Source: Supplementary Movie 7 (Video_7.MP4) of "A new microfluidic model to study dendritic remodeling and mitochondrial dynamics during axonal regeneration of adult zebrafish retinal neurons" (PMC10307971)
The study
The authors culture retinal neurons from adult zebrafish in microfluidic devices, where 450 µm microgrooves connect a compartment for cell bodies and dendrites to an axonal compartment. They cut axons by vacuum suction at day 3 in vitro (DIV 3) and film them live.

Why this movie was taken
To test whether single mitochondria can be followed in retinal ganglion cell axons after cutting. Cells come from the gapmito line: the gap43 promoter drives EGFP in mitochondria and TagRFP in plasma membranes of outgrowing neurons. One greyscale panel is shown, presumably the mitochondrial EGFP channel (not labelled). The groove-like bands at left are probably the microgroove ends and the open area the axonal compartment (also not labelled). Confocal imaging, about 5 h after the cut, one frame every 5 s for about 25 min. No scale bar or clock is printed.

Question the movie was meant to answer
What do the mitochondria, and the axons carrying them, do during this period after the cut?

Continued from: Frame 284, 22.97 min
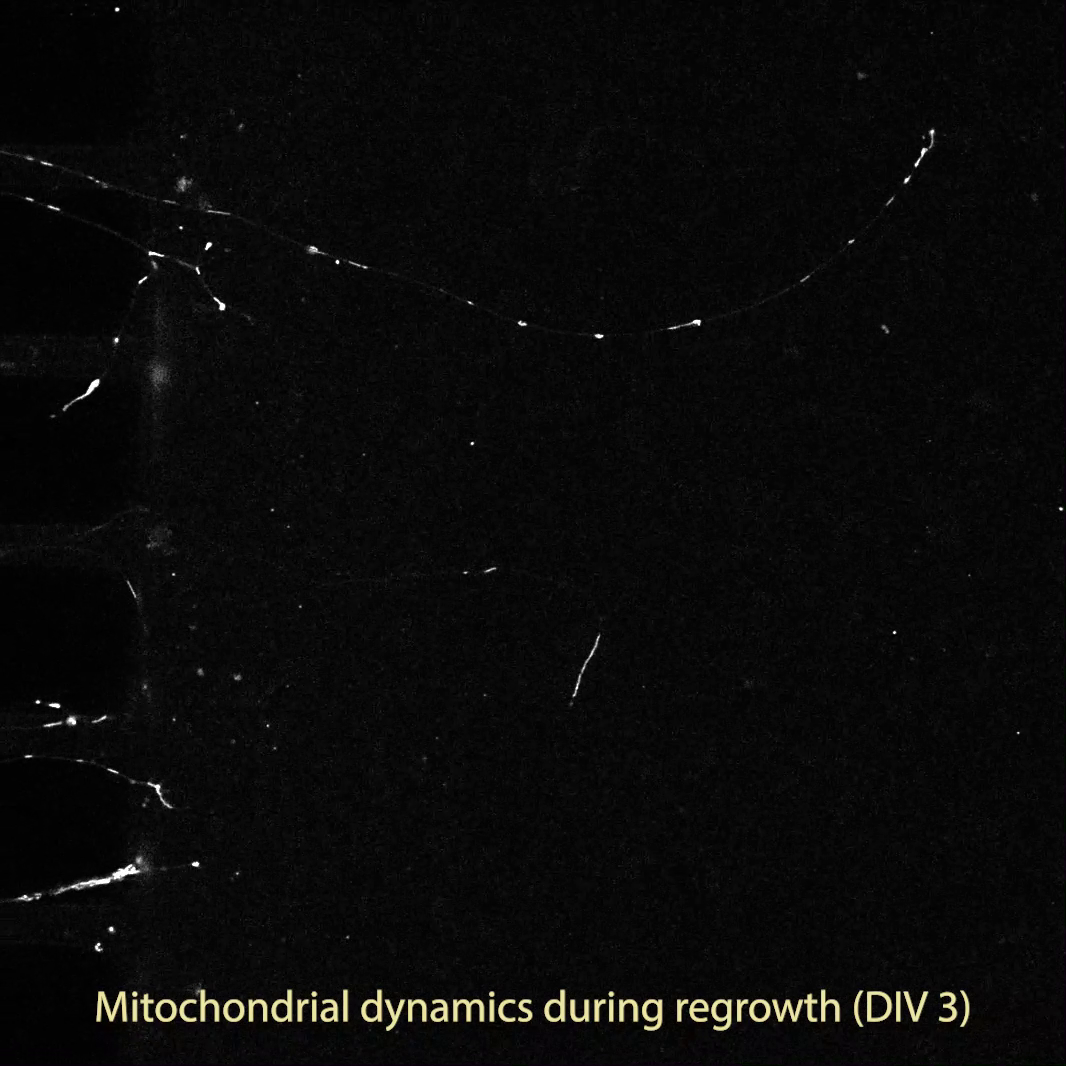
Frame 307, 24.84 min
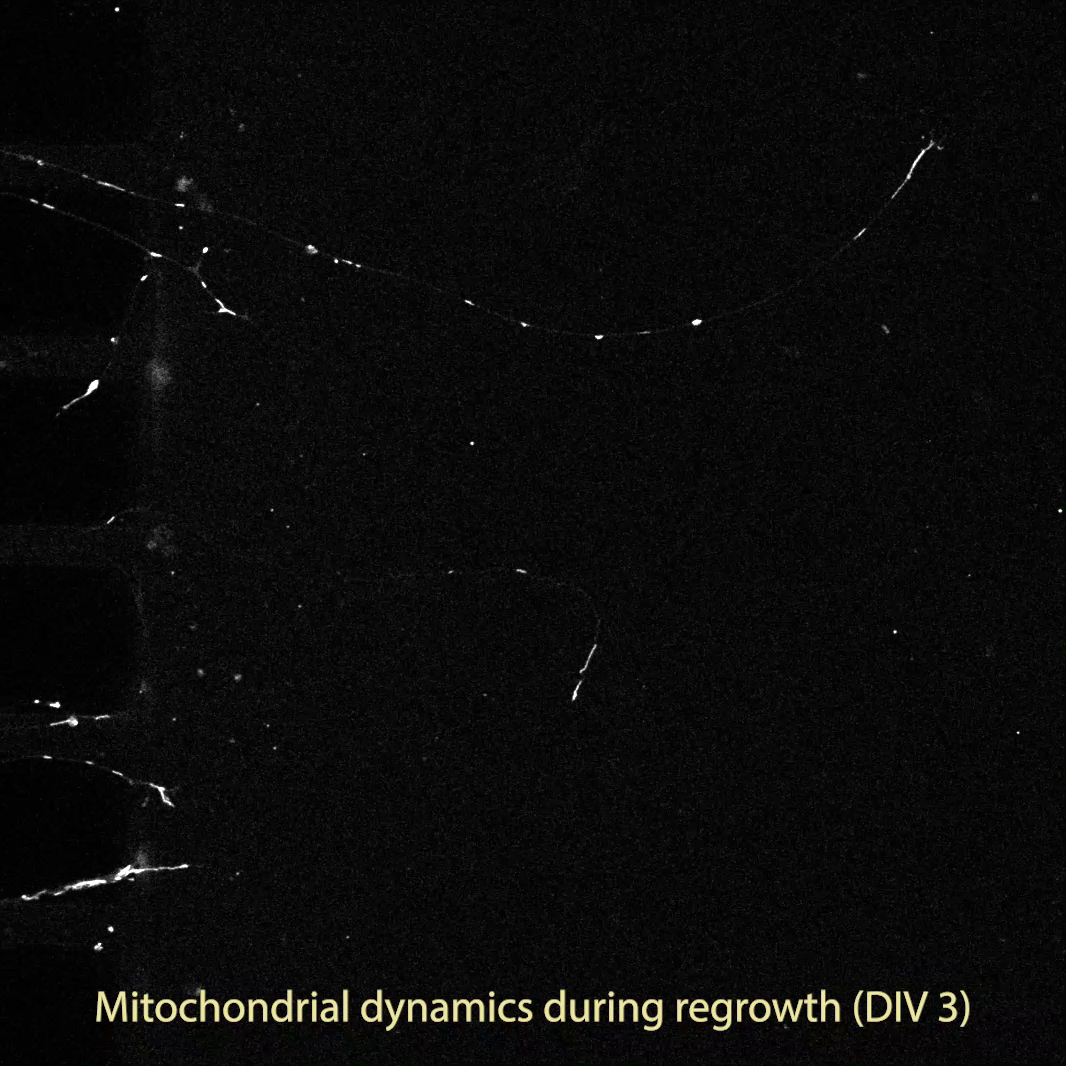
Traffic still runs both ways as the movie nears its end, with little further lengthening. The mitochondrion along the chamber wall rounds the groove corner by 23.3 min and runs homeward out of view by about 24.5 min, probably on dynein. From about 24.2 min another heads outward from the same groove along the second axon's own path, probably on kinesin, so that axon is being resupplied.

Farther along the second axon, the outer shaft mitochondrion reverses its earlier homeward creep: it moves outward until about 24 min and then stalls, while a smaller one lies farther homeward. The distal chain parts into two pieces, through division or separation of touching organelles.

Mitochondria fill the gap along the bundle's short process without passing its former end dot, so this is filling rather than growth. The short axon beside it, which had been advancing, has nearly stalled, and its mitochondria now split between two short twigs. In the long axon, tip beads merge into an elongated signal and the bright hook empties, leaving a faint forked end; its earlier advance was therefore not sustained. Persistent docked dots still separate the moving rods. The bent axon's limb now carries a Y-shaped mitochondrial signal near its end, suggesting a small branch there.

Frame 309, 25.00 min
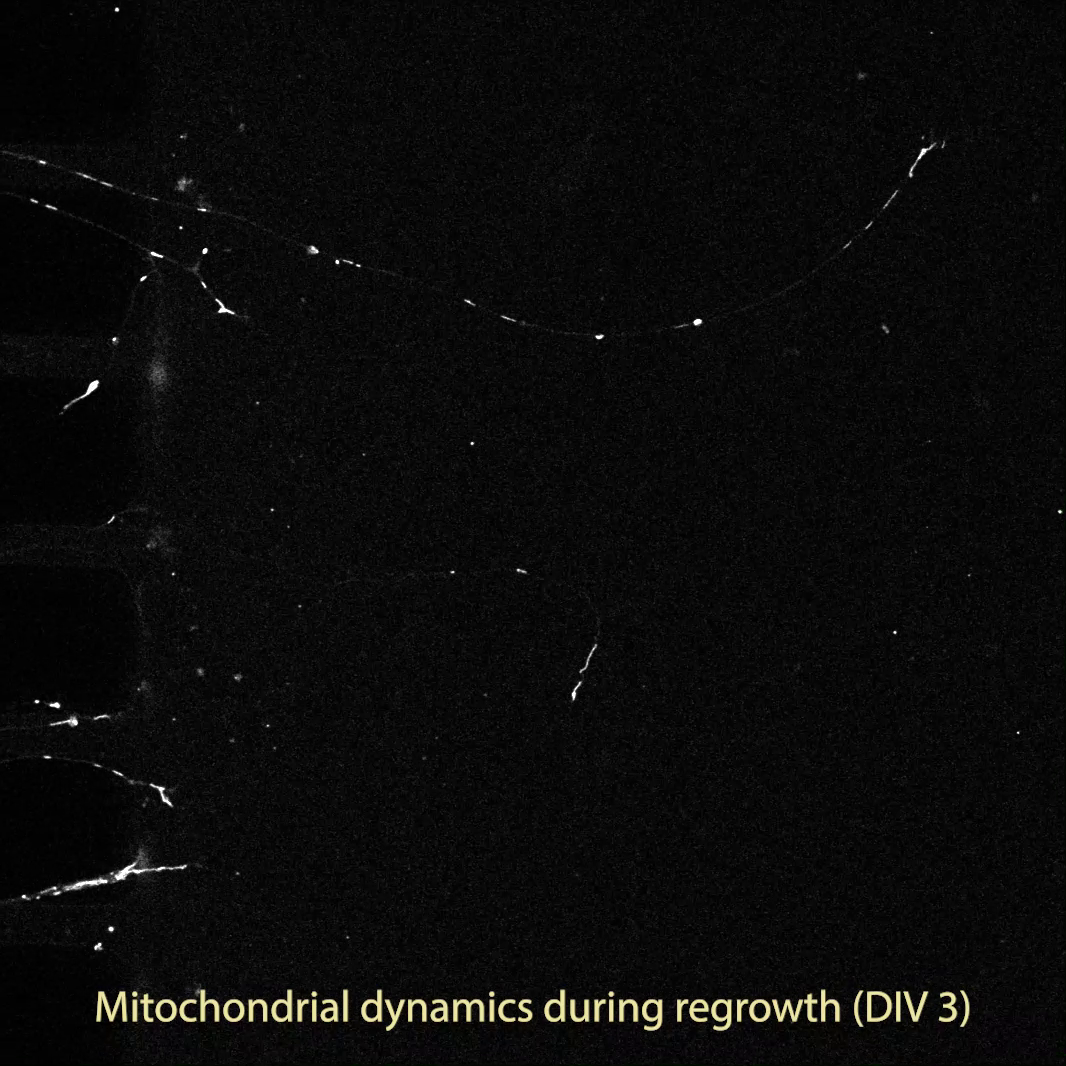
Transport continues to the last frame, mostly within the long axon, and without visible lengthening over these 10 s. A rod between two docked bodies runs outward and reaches the farther one, covering more of that distance in the second 5 s step, consistent with kinesin. On the groove side of the nearer docked body, another rod shifts slightly homeward, while a mitochondrion just past the groove mouth moves outward by roughly its own length. Neighbouring organelles therefore choose directions independently, while the docked bodies stay put.

At this axon's tip, the elongated signal separates into a compact body at the fork and a piece lagging behind it, again favouring contact over lasting fusion, although division is possible. Signal brightens in the fork, probably refilling existing process.

The second axon's shaft mitochondria hold position, and its distal pieces touch again without reaching farther, so their parting was at least partly reversible contact. The outbound mitochondrion entering this axon near its groove mouth barely moves, suggesting a pause. The dense bundle is unchanged.

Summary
These zebrafish retinal axons redistribute mitochondria continuously about 5 h after being cut. Runs in both directions fit kinesin and dynein transport and have similar speeds, about four groove widths per minute in the second axon, while docked mitochondria hold supplies locally. In that axon an outbound and a homeward mitochondrion cross at 2.2 min. Two others meet in its groove near 8.9 min, travel out as one long body and separate near 11 min, so division is not needed to explain that event. Three gather in its shaft by 13.3 min and three leave by 14.4 min. In the bent axon, the corner crowd of 17.9 min dispersed by 18.75 min.

Endings behave differently over the whole movie. The short axon beside the dense bundle advances about two and a half groove widths by 20 min, then nearly stalls and forks. The bent axon's outer limb extends from about 5 min, with faint signal leading and mitochondria following. The second axon's turned process is first faintly visible at 2–3 min, holds its length, then fills and extends from about 12 min. The long axon's tip mostly fills, while its side arm empties by about 12 min. The bundle's process withdraws its hooked end at 1–4 min; mitochondria partly re-enter that course near 20 min and draw back.

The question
The movie answers it well for sparsely loaded axons. Single mitochondria can be followed: one runs homeward at 1.9–4.1 min, another outward at 11.0–12.4 min, and the hooked one leaves at 20.1–21.6 min. They move, pause, dock and reverse. Identity is lost where organelles overlap (14.20 min) or in the dense bundle.

Several axons extend, turn or branch, probably by real growth where faint signal advances ahead of the mitochondria. In embryonic zebrafish retinal axons, mitochondrial positioning and anterograde transport correlate with outgrowth [PMC6751374]. Without the membrane channel or uncut axons, this movie cannot show whether mitochondria drive growth, whether the cut changed their transport, or whether each axon was cut or newly grown.

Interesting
First, the second axon switches endings. Mitochondria enter the turned process while one dot remains on the original heading, then slides in to join them at about 19.4 min. The fork is fairly certain; its cause is unknown. In mouse cortical neurons, mitochondria recruited to synaptic boutons support stabilization rather than formation of branches [PMC10958033]. Simultaneous TagRFP imaging and optogenetic mitochondrial removal from one branch would test this here.

Second, docked mitochondria behave differently in growing and settled axons. A rod in the short axon drifts forward about as far as its tip advances, whereas several dots in the long axon hold position for many minutes and one bright body shifts only slightly in 25 min. In chick and Aplysia neurons, docked mitochondria are carried forward with the microtubules as the neurite elongates [PMC5544698]. The drift is clear; bulk microtubule advance is a guess, which fluorescent microtubule speckles would test.

Third, mitochondria repeatedly join and part, and in the second axon as many leave as arrive. I am moderately confident that this is contact rather than lasting fusion. Brief fusion could still share contents. Photoactivating matrix GFP in one mitochondrion would reveal mixing, and Drp1 inhibition would test division.

